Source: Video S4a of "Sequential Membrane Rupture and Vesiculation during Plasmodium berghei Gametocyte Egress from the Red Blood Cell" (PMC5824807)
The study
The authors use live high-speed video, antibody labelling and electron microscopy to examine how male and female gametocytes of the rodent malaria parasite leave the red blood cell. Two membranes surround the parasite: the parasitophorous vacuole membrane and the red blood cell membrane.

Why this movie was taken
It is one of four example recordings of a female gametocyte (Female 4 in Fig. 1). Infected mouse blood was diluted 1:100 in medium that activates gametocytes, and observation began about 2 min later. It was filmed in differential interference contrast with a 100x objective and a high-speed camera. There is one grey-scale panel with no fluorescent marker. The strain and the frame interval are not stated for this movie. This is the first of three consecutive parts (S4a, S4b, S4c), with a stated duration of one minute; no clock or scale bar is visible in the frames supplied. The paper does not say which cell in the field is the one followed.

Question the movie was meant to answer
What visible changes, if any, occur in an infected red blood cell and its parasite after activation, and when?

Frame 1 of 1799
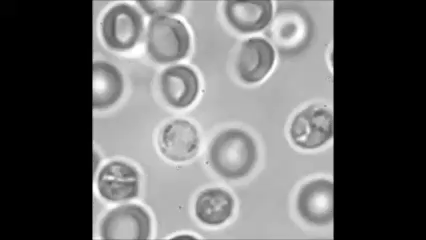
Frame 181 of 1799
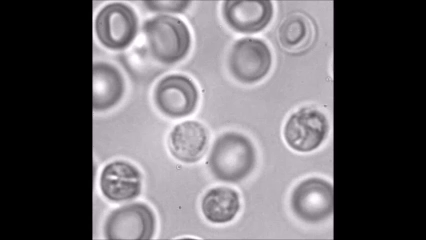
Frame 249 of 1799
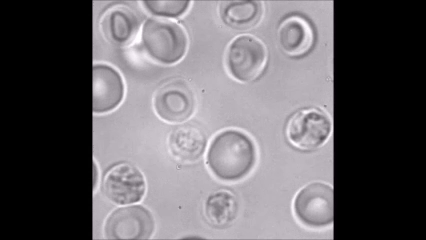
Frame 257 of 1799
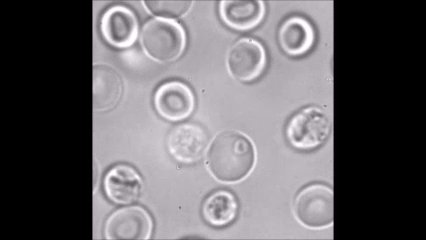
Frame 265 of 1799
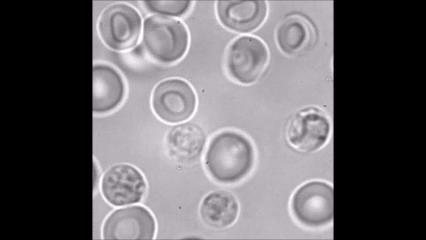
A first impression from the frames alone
The cell that opens is already optically empty for the whole half minute beforehand. From frame 1 to frame 975 the pale cell's interior stays close to the medium at every focal level, while the three dense infected-looking cells and smooth red cells repeatedly regain a dark interior. Only this cell opens. Inference: haemoglobin may have left through small pores, or been consumed, well before the visible burst. If so, egress has an early, silent permeabilisation step and a later mechanical one. It is puzzling that a host already leaky to haemoglobin could still expel material abruptly; stored elastic stress in the membrane, or a still sealed vacuole, would explain it without fluid pressure in the host cytoplasm.

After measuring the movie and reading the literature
Cell about to open looks pale, partly artefact
In this one movie, the malaria-infected blood cell that opens is paler than three infected-looking neighbours for 34 seconds beforehand, but uneven lighting accounts for much of that paleness, and the authors already suggest that host cell contents have been digested or have leaked out by then.

No test of haemoglobin or membrane permeability can be run on this movie: there is no absorption channel, dye or non-activated control. What can be tested is brightness, in one opening cell against three dense neighbours. That cell is the authors' Female 4 (Fig. 1m-p): swollen at 4.2 s, vacuole-membrane vesicles at 22.6 s, pore at 34.5 s.

In raw pixels the contrast is there. Before opening the pale cell averages +1.8 grey levels relative to medium and the three dense cells -22 to -28; it is paler than 3 of 3 in every frame, whatever disc size or small centring error is used. 'At every focal level' is too strong: it swings from about -15 to +17 with focus, and the dense cells approach medium in focus.

Two controls weaken the reading. A smooth red cell, presumably full of haemoglobin, also averages near zero in its inner disc, because its lens-like centre is bright and its rim dark. Darkness here is largely refraction. And the field is unevenly lit: medium beside the pale cell is 12.8 levels too bright, and a background map from S4a and S4b puts roughly +11 to +21 under it. After subtraction the cell stands at -16.6 against -21 to -28: somewhat paler in at least 92% of frames, but not empty. The map is sparse and steep there. Raw values show no step at opening; corrected ones go from -16.6 to -5.8, which would argue against prior emptiness but is equally fragile.

Emptiness did not repeat in 0 of 2 interpretable independent events: the S1 and S2 openers are darker than medium beforehand, and an unopened cell in S1 is in the same range as the opener (uncorrected). S3 was not interpretable, and S4b is the same cell. S4c and the male movies were not opened.

The biological idea is not new. The source paper infers that red-cell cytoplasm 'is largely digested or has leaked out', and shows gametocytes without it inside an intact membrane. A review credits the perforin PPLP2 with releasing erythrocyte cytoplasm before final rupture (see also). A sealed vacuole is contradicted by vesicles marked 12 s before the pore.

Conclusion: a modest paleness in one cell, exaggerated by lighting, compatible with digestion, leakage or a parasite filling its host. It is pale from frame 1, so its cause and timing remain untested; what would be new is only an approximate brightness trace.

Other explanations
(1) Haemoglobin lost through small pores before rupture. For: PPLP2 literature; the authors' 'leaked out' option. Against: no dye; pale from frame 1, so no loss is seen; 0 of 2 other events empty-looking. About 15-20% as the main cause here; untested in this movie.
(2) Haemoglobin digested during growth, before activation. For: Fig. 8b legend 'completely digested'. Against: not timed in this movie; cannot be separated from (1). About 40% as a contributing cause.
(3) Paleness wholly an illumination artefact. For: flat-fielding lowers the pale cell by about 18 levels. Against: still paler than each of 3 dense neighbours in at least 92% of frames; lower texture contrast (SD 15.5 versus 20-24). About 20%, since the field is imprecise there.
(4) The dense neighbours are other stages or cell types (asexual parasites, males, reticulocytes), so the comparison says nothing about readiness to open. Identity is not given; about 60% (inference).
(5) Vacuole sealed until the burst. Against: authors mark PVM vesicles inside this cell about 12 s before the pore. Under 10%.

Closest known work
Nearest: PMC5824807 (opened, source): same cell, same inference of digested or leaked RBC cytoplasm before opening. PMC7522308 (opened by keyword, review): without PPLP2, perforation of the RBC membrane, 'essential to release the erythrocyte cytoplasm prior to the final rupture', is impaired; this is already the two-step egress proposed. PMC5104695 (opened by keyword): cites that PPLP2 knockouts fail to permeabilise the erythrocyte membrane after PVM lysis. PMC7105882 (opened by keyword): recombinant perforin domain releases haemoglobin and admits dextran, in vitro. PMC10325081 (opened by keyword): RBCM poration seen with phalloidin just before egress in asexual schizonts. PMC4312913 (Wirth 2014, primary PPLP2 paper): tried, not in the open collection; known only through citing papers. Left as new: only an approximate brightness trace of one cell, which does not establish a mechanism.

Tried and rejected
Automatic disc tracking drifted onto neighbours; replaced by keyframed tracks, tested with +/-3 px offsets. Integrated deficit meant to cancel defocus gave physically implausible positive values for the pale cell (+25 to +34) before opening and +7 to +15 after; this pointed to a locally bright background and was not used as absorption. Matching focus by the smooth cell's mean left almost no usable bins. Binning by dense-cell mean showed the raw pale cell slightly brighter before egress than after in most bins, but this inherits the illumination problem. The flat field was not applied to S1-S3.

